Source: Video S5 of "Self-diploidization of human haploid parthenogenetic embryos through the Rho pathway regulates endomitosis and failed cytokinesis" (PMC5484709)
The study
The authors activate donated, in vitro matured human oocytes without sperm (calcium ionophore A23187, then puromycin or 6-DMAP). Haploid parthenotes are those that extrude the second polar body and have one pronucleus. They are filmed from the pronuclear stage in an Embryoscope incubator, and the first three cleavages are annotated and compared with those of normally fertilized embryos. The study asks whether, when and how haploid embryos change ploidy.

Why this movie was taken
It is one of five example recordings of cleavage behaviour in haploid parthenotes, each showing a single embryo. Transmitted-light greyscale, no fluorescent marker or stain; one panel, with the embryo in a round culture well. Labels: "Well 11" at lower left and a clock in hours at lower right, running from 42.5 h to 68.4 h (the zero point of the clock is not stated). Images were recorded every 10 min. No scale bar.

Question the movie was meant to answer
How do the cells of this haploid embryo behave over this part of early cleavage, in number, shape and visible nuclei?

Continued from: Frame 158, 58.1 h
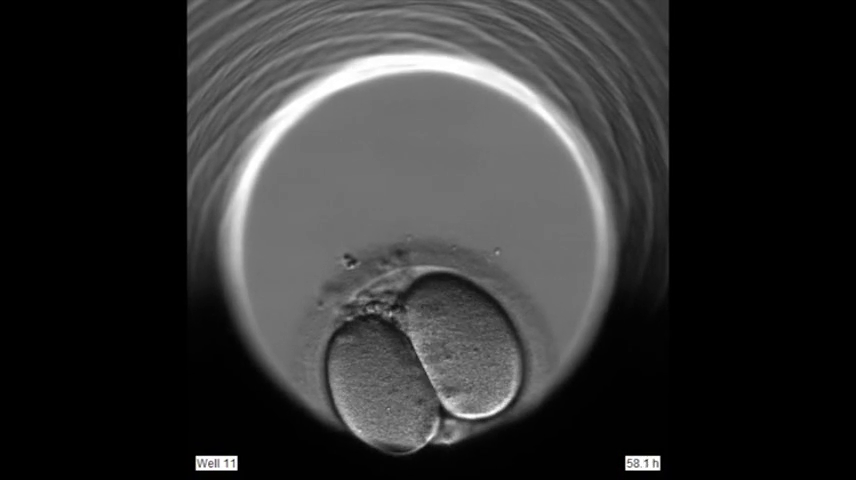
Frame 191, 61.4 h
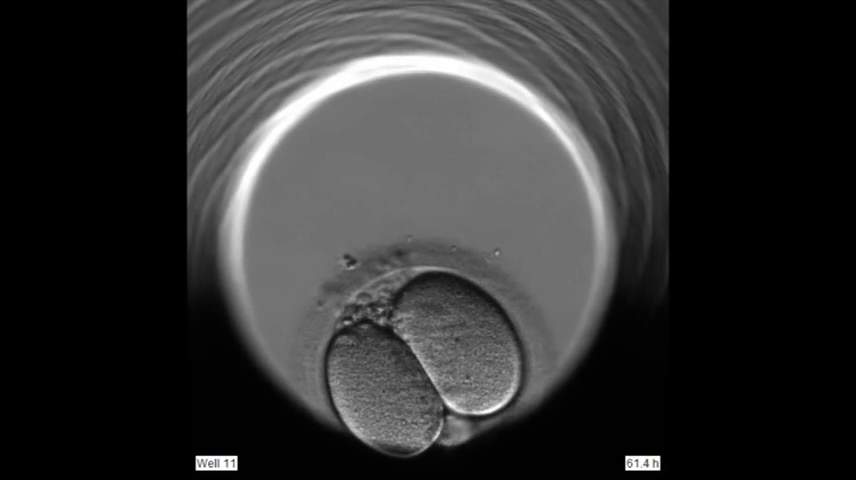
Both blastomeres stay quiet and undivided for more than three hours, as expected of cells in interphase or arrest, when cortical actomyosin tension is low and steady. Their free edges remain smooth ovals with no blebs, ruffles or furrows, and the partition stays sharp from notch to notch, so they remain two separate cells. The only shape change is slow and slight: the left cell's end flattens and becomes a little uneven against the fragments, probably because they press on it.

No third outline reappears even though the cells hold nearly still, which makes it less likely that a daughter was only briefly hidden by a roll, and favours the merging I suggested at 55.5 h. In fertilized human embryos, successive cleavages are usually about half a day apart, so a pause this long could be a normal interphase, perhaps with DNA replication under way. Even cytoplasm still hides any nucleus, leaving nuclear number and ploidy unknown.

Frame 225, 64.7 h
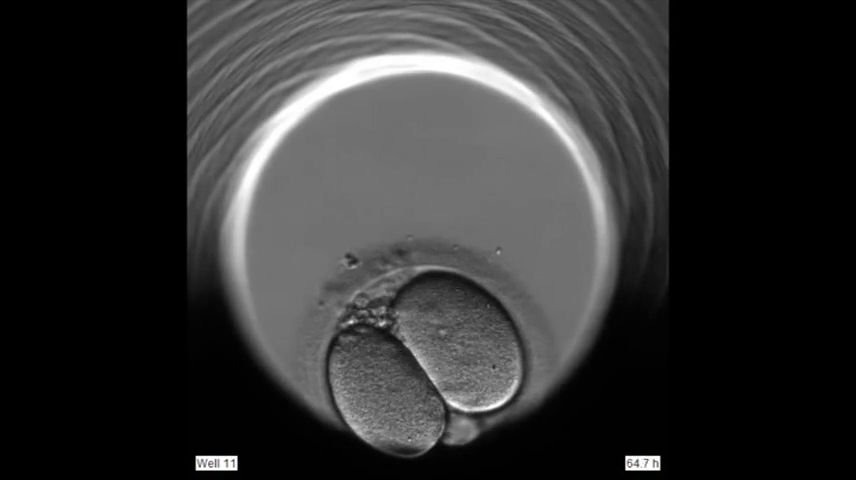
Both blastomeres remain quiet and undivided, with smooth ovals, a sharp unbroken partition, no furrows and no third outline, so cortical tension is probably still low and steady. The left cell has now gone 22 hours without adding a cell. In fertilized human embryos the corresponding cycle takes about 12 to 13 hours (PMC5081708), so this cell has missed a cleavage or has a slowed or arrested cycle. The right cell did cleave, but its daughters probably merged at 55.2 to 55.5 h. In haploid mouse embryos, spindle and contractile-ring defects make cytokinesis fail from the second mitosis onward, leaving cells with doubled ploidy or two nuclei (PMC12800424). If chromosomes separated in the right cell's division, merging would leave it with an extra set, but this movie cannot show that.

The cytoplasm is not completely static: a dark granule in the right-hand blastomere drifts slowly toward its outer flank, mostly before about 63 h. Slow cytoskeletal transport or a slight roll of the cell would explain this. Small pale spots come and go near that cell's centre, but none has a lasting envelope, so I still cannot count nuclei.

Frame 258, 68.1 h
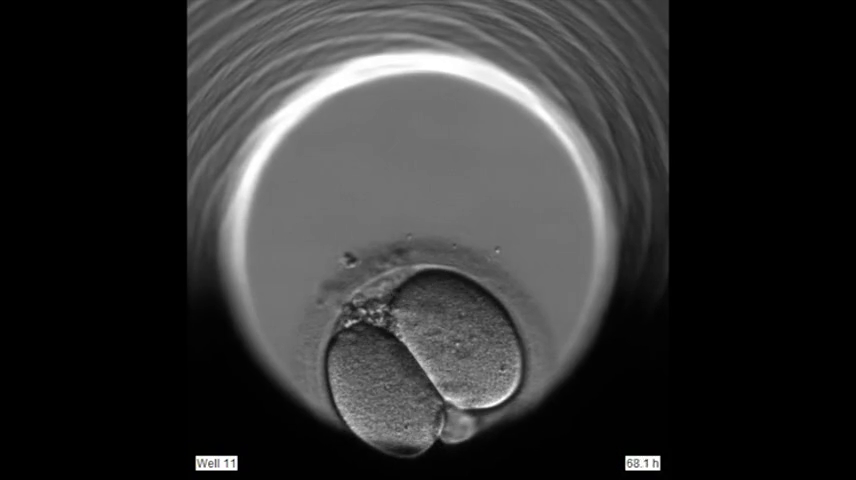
Both blastomeres remain undivided and quiet, so the embryo still has two cells about 25 hours after the movie began. Their smooth free edges and sharp, continuous partition show no new cleavage, fusion or return of the suspected third cell. An arrested or greatly slowed cycle now looks more likely than a normal long interphase, although the cells' intact outlines and even cytoplasm give no sign of degeneration.

The one local change is in the left blastomere, where the edge beside the small body in the notch away from the fragments becomes slightly concave, gradually from about 66.4 h. The body probably presses into a soft, low-tension cortex; the dent is too shallow and too closely matched to its neighbour to call a furrow. In the right blastomere, the dark granule creeps a little closer to the outer flank, then nearly stops after about 66.4 h. Pale central specks still lack an envelope, so nuclear number and any change in ploidy remain unknown.

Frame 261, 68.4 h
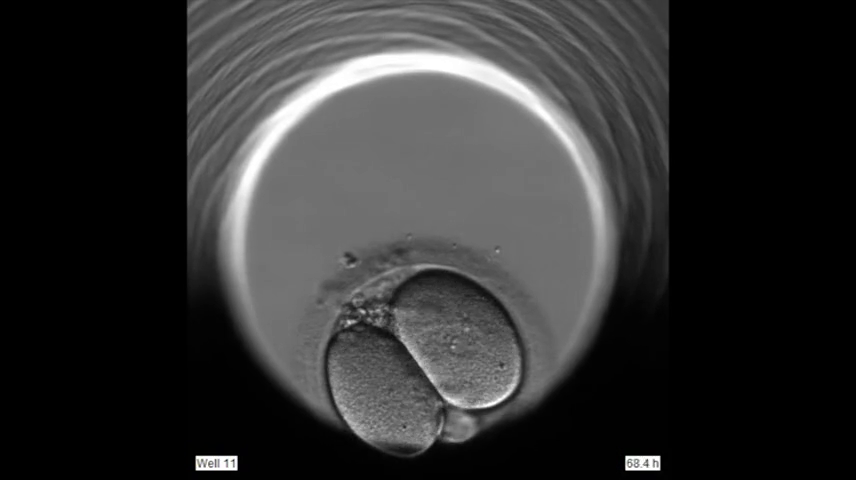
The embryo ends the recording as two quiet, undivided blastomeres: their outlines and partition hold steady, with no furrow, bleb or third cell in these last minutes.

Small pale bodies near the centre of the right-hand blastomere become more distinct at 68.2 to 68.4 h, and a faint pale arc now curves over them. In another haploid recording of this study, a pronucleus shows a similar pale rim over bright precursor bodies, so these may mark an interphase nucleus. However, the arc is incomplete and seen only in the last images, vesicles could look similar, and the dark granule sharpens at the same moment, so a slight focus shift may explain their appearance. I cannot say whether there is one nucleus or two.

Over the whole movie, a vigorous contractile episode produced a third cell that lasted about three hours but no lasting increase in cell number. A cleavage of the right cell followed by merging of its daughters is the best explanation. If the chromosomes had already separated, merging would leave two haploid sets in the right cell, as two nuclei or one diploid nucleus. Confirming that would need DNA staining or chromosome counting.

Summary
Cleavage divides egg cytoplasm without growth, and cell number rises only if chromosome separation and cytokinesis stay coupled. This parthenote must organise its spindles without sperm centrioles. It begins as two rounded, overlapping blastomeres (42.5 h). The left one pulls its cytoplasm inward and relaxes at 46.4 to 47.9 h. In the right one, a central group of bright bodies, probably marking its nucleus, disperses at 47.9 to 48.5 h as the cell rounds, which suggests mitotic entry. About three hours later it contracts vigorously, from 50.5 h, with clear bleb-like pockets, ruffling and furrows; actomyosin probably drives this. A new boundary shows at 51.4 h and again at 51.7 to 52.0 h, and from 52.5 h a rounded third cell lies out of focus across both large cells. It persists until 55.2 h, then vanishes into the right blastomere within 10 to 20 minutes. The study's own caption for this recording likewise names blastomere fusion: one cell divides and its daughters fuse again. From 58.1 to 68.4 h the embryo is two smooth, quiet cells behind a sharp partition.

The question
The movie answers this partly. For number, it clearly shows two cells at the start and end (42.5, 50.0, 58.1, 68.4 h), strong evidence for three at about 52.5 to 55.2 h, and no lasting gain over 26 hours. The third cell is out of focus, and whether its membrane fused or an unsealed bridge reopened cannot be told. For shape, it clearly shows rounded or oval cells passing through strong contraction and internal folding (50.5 to 53.0 h, especially 51.5 h), then smoothing. For nuclei, it gives only hints: a probable nucleus in the right cell until about 48 h, and a possible one at 68.4 h, neither with a complete envelope. Merging daughters could make a haploid cell diploid or binucleate, and haploid mouse embryos reach that state through failed cytokinesis at the same division (PMC12800424), but this movie shows no ploidy change.

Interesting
First, the two blastomeres contract out of step, one hours before the other, and only the right one divides, briefly. Each may run its own cycle, with cortical contraction activated despite a poorly placed spindle. I am confident of the timing, not the cause. Live tubulin, DNA and myosin imaging, with and without added centrioles, would test this.

Second, pale spots cluster in the more active blastomere from 42.5 to about 47.9 h, disperse by 48.5 h, and resemble spots there at 68.4 h. A nucleus dissolving before the division and another visible at the end could explain this, since a haploid pronucleus in another recording of this study looks similar and disappears about three hours before cleavage; vesicles or focus could too. Confidence is moderate for the first, low for the last. Live histone and nuclear-envelope markers would show it.

Third, the body in the notch away from the fragments looks larger and rounder at 68.4 h than at 58.1 h, beside a dented neighbour. It may be swelling, or simply moving into view. Confidence is moderate for the appearance, low for swelling. Three-dimensional imaging with membrane and DNA dyes would measure its volume and show whether it contains chromosomes.

